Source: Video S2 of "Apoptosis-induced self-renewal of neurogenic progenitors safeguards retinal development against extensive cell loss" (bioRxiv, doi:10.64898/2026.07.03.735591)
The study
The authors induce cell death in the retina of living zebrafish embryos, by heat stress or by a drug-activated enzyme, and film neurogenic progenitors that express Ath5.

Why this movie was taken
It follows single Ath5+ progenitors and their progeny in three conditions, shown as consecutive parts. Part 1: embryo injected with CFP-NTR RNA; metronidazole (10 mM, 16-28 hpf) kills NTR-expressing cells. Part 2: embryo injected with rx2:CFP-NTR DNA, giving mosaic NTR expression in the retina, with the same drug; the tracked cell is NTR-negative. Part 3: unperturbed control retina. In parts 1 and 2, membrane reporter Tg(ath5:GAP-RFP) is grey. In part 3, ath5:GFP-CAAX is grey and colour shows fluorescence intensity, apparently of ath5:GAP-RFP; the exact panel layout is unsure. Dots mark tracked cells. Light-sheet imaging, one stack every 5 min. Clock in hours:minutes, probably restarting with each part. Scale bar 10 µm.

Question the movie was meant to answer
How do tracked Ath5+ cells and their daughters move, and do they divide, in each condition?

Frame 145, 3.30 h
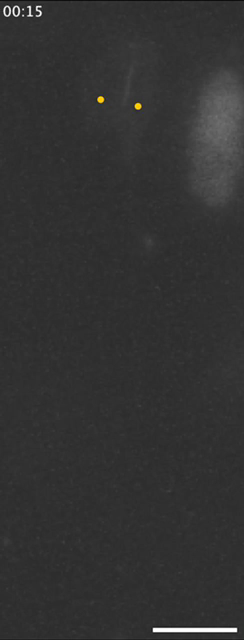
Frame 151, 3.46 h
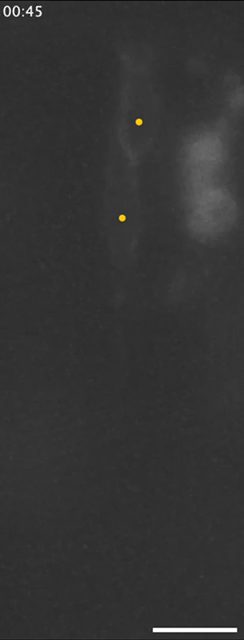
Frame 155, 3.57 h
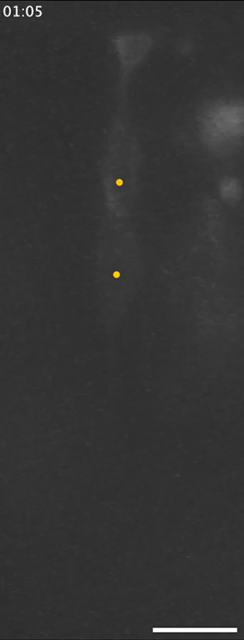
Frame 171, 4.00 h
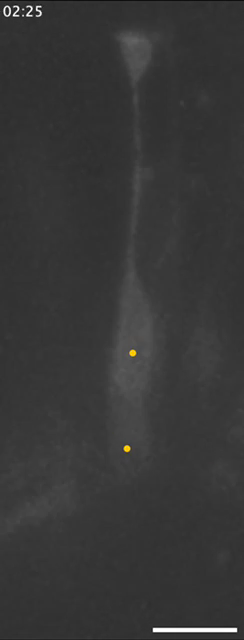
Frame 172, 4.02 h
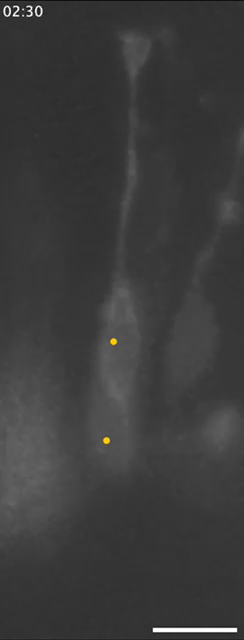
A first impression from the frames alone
Sisters differ in ath5 reporter signal before they part, and the stronger one becomes the basal cell. By 01:20 one soma is outlined more clearly by GAP-RFP, and at 02:25 the trailing sister is again the better labelled. At 03:25 the deeper cell, probably the same one after the exchange of places, is the brighter. The dimmer sister climbs only after 04:00 and later divides, while the bright one stays basal and becomes very bright. If identity holds through the crossing, unequal reporter build-up precedes divergent movement by up to two and a half hours. It could be an early readout of unequal ath5 activity or of cell-cycle exit. Reporter inherited through the mother's membrane should be roughly equal, so later differences should reflect expression, membrane area or focus.

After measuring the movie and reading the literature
Sister brightness gap does not predict fate
In one zebrafish retina clip, the trailing of two newborn sister cells looks about one and a half to four times brighter for about an hour before they pass each other, but who is who after the pass is uncertain, and in the one clip where both sisters can be followed plainly the early brightness pointed to the wrong cell.

When an Ath5+ progenitor of the zebrafish retina divides, its daughters normally part: one settles basally as a neuron, the other becomes an apical photoreceptor precursor. After induced cell death some daughters return and divide again. The finding asks whether, in one such pair, reporter brightness differs before the sisters part, and whether the brighter one becomes the basal cell.

The tests that would decide this, signal over full raw volumes and independently coloured sisters, cannot be run here, and the available comparison goes against the rule. In the control canonical division of Video S1, the one pair with plain fates, the trailing sister is slightly brighter early (1.1-1.3) yet stays apical; the basal neuron is brighter only after about 160 min. Heat-stress part 2 shows no gap, and part 5 a mild trailing bias without matched fates: 0 of 3 pairs support prediction.

What is seen is the early gap itself, in 1 of 1 pair. From 00:30 to 02:40 the trailing sister is brighter in all 27 frames; two earlier, near-noise frames go the other way. Lateral integration gives block means of 1.4, then 2.0, 3.9 and 2.5. A global background shrinks this to 1.4-1.7. Saturation and a moving background floor are not seen in this window.

Identity is the weak link. Between 02:45 and 03:20 the somata overlap, three frames are blurred and both dots share a colour. Dot linking is indifferent, 359 px without exchange and 366 px with it. For an exchange, a bright apical process seems to stay with the bright soma and ends on the deeper cell, though using brightness to settle identity is partly circular. Fig. 3H has no returning track at 12-15 um at 60-95 min, where the trailing sister was, but no trace fits this cell exactly. An exchange would also make the leading sister the returner, unlike the described faster descent of ganglion cells that inherit the basal process.

The cause is untested. Membrane of the apical process and loss of the leading sister from a projected substack could produce a trailing bias, which three other divisions show more weakly. Against this, the gap here is larger, and edge sharpness did not show the dim sister as blurred. Unequal expression therefore remains possible.

The passages of the paper that I read do not measure sister intensity; Fig. 3E shows the late bright basal cell. Unequal ath5 onset between sisters is known one division earlier (PMC7679139).

Verdict: a real early inequality in the pixels of one pair; no support for it as a predictor of fate.

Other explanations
1) Real unequal reporter build-up, with the bright trailing sister becoming the basal neuron (first reader's reading), about 30%. For: the bright apical process appears continuous through the crossing; the gap grows from about 1.3 to 2-4 fold after birth; Fig. 3H, read by eye, has no returning track near 12-15 um depth at 60-95 min, where the trailing sister lay. Against: identity is resolved partly by brightness, which is circular; no Fig. 3H trace matches the movie exactly and it is not known that this cell is plotted; dot linking slightly favours no exchange; 1 pair only; the control pair points the other way.
2) No exchange: the bright trailing sister returns and divides, the dim leader becomes the basal neuron, about 15%. For: marginally cheaper linking (359 vs 366 px); RGCs that inherit the basal process move basally faster than the sister (PMC5767219); the control of S1 part 1 follows that order. Against: process continuity and the Fig. 3H reading. This would reverse the claim.
3) Compression, saturation, splicing or rescaling as sole cause: no sign before 320 min; display gamma unknown. Unlikely.

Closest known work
Nearest opened: PMC7679139 (Nerli 2020, passages). Multipotent progenitor divisions in zebrafish retina give one Ath5+ and one Ath5- sister, with Notch and Sara endosomes involved. Same: sisters unequal for an ath5 reporter in live light-sheet imaging. Differs: one division earlier, presence or absence rather than graded signal between daughters of an Ath5+ cell. 
PMC5767219 (retina migration review, opened by passages): RGCs inheriting the basal process translocate basally faster than the sister, then lose the apical process. No reporter intensity; opposite order to the exchange reading here. 
Nerli 2023 (EMBO J) was seen only in the reference list, not opened. That early basal neurons are bright for ath5 reporters is established knowledge, not traced to an opened paper. Eight searches found no paper using early sister reporter ratio to predict return. Left as new: one pair with a graded early gap, of untested cause.

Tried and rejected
Nearest-neighbour linking as arbiter of identity: exchange and no exchange cost nearly the same. Highlighted Fig. 3H track as this cell: it reaches the surface about 80 min too early. Matching the deep black traces of Fig. 3H: minima near 45 um at about 135-155 min resemble the leading sister, but no trace fits throughout. In-plane blur as cause: lateral integration left the gap in place and sharpness did not separate the sisters; position outside the substack cannot be tested in a projection. Digitising the figure in the sandbox: file not present.

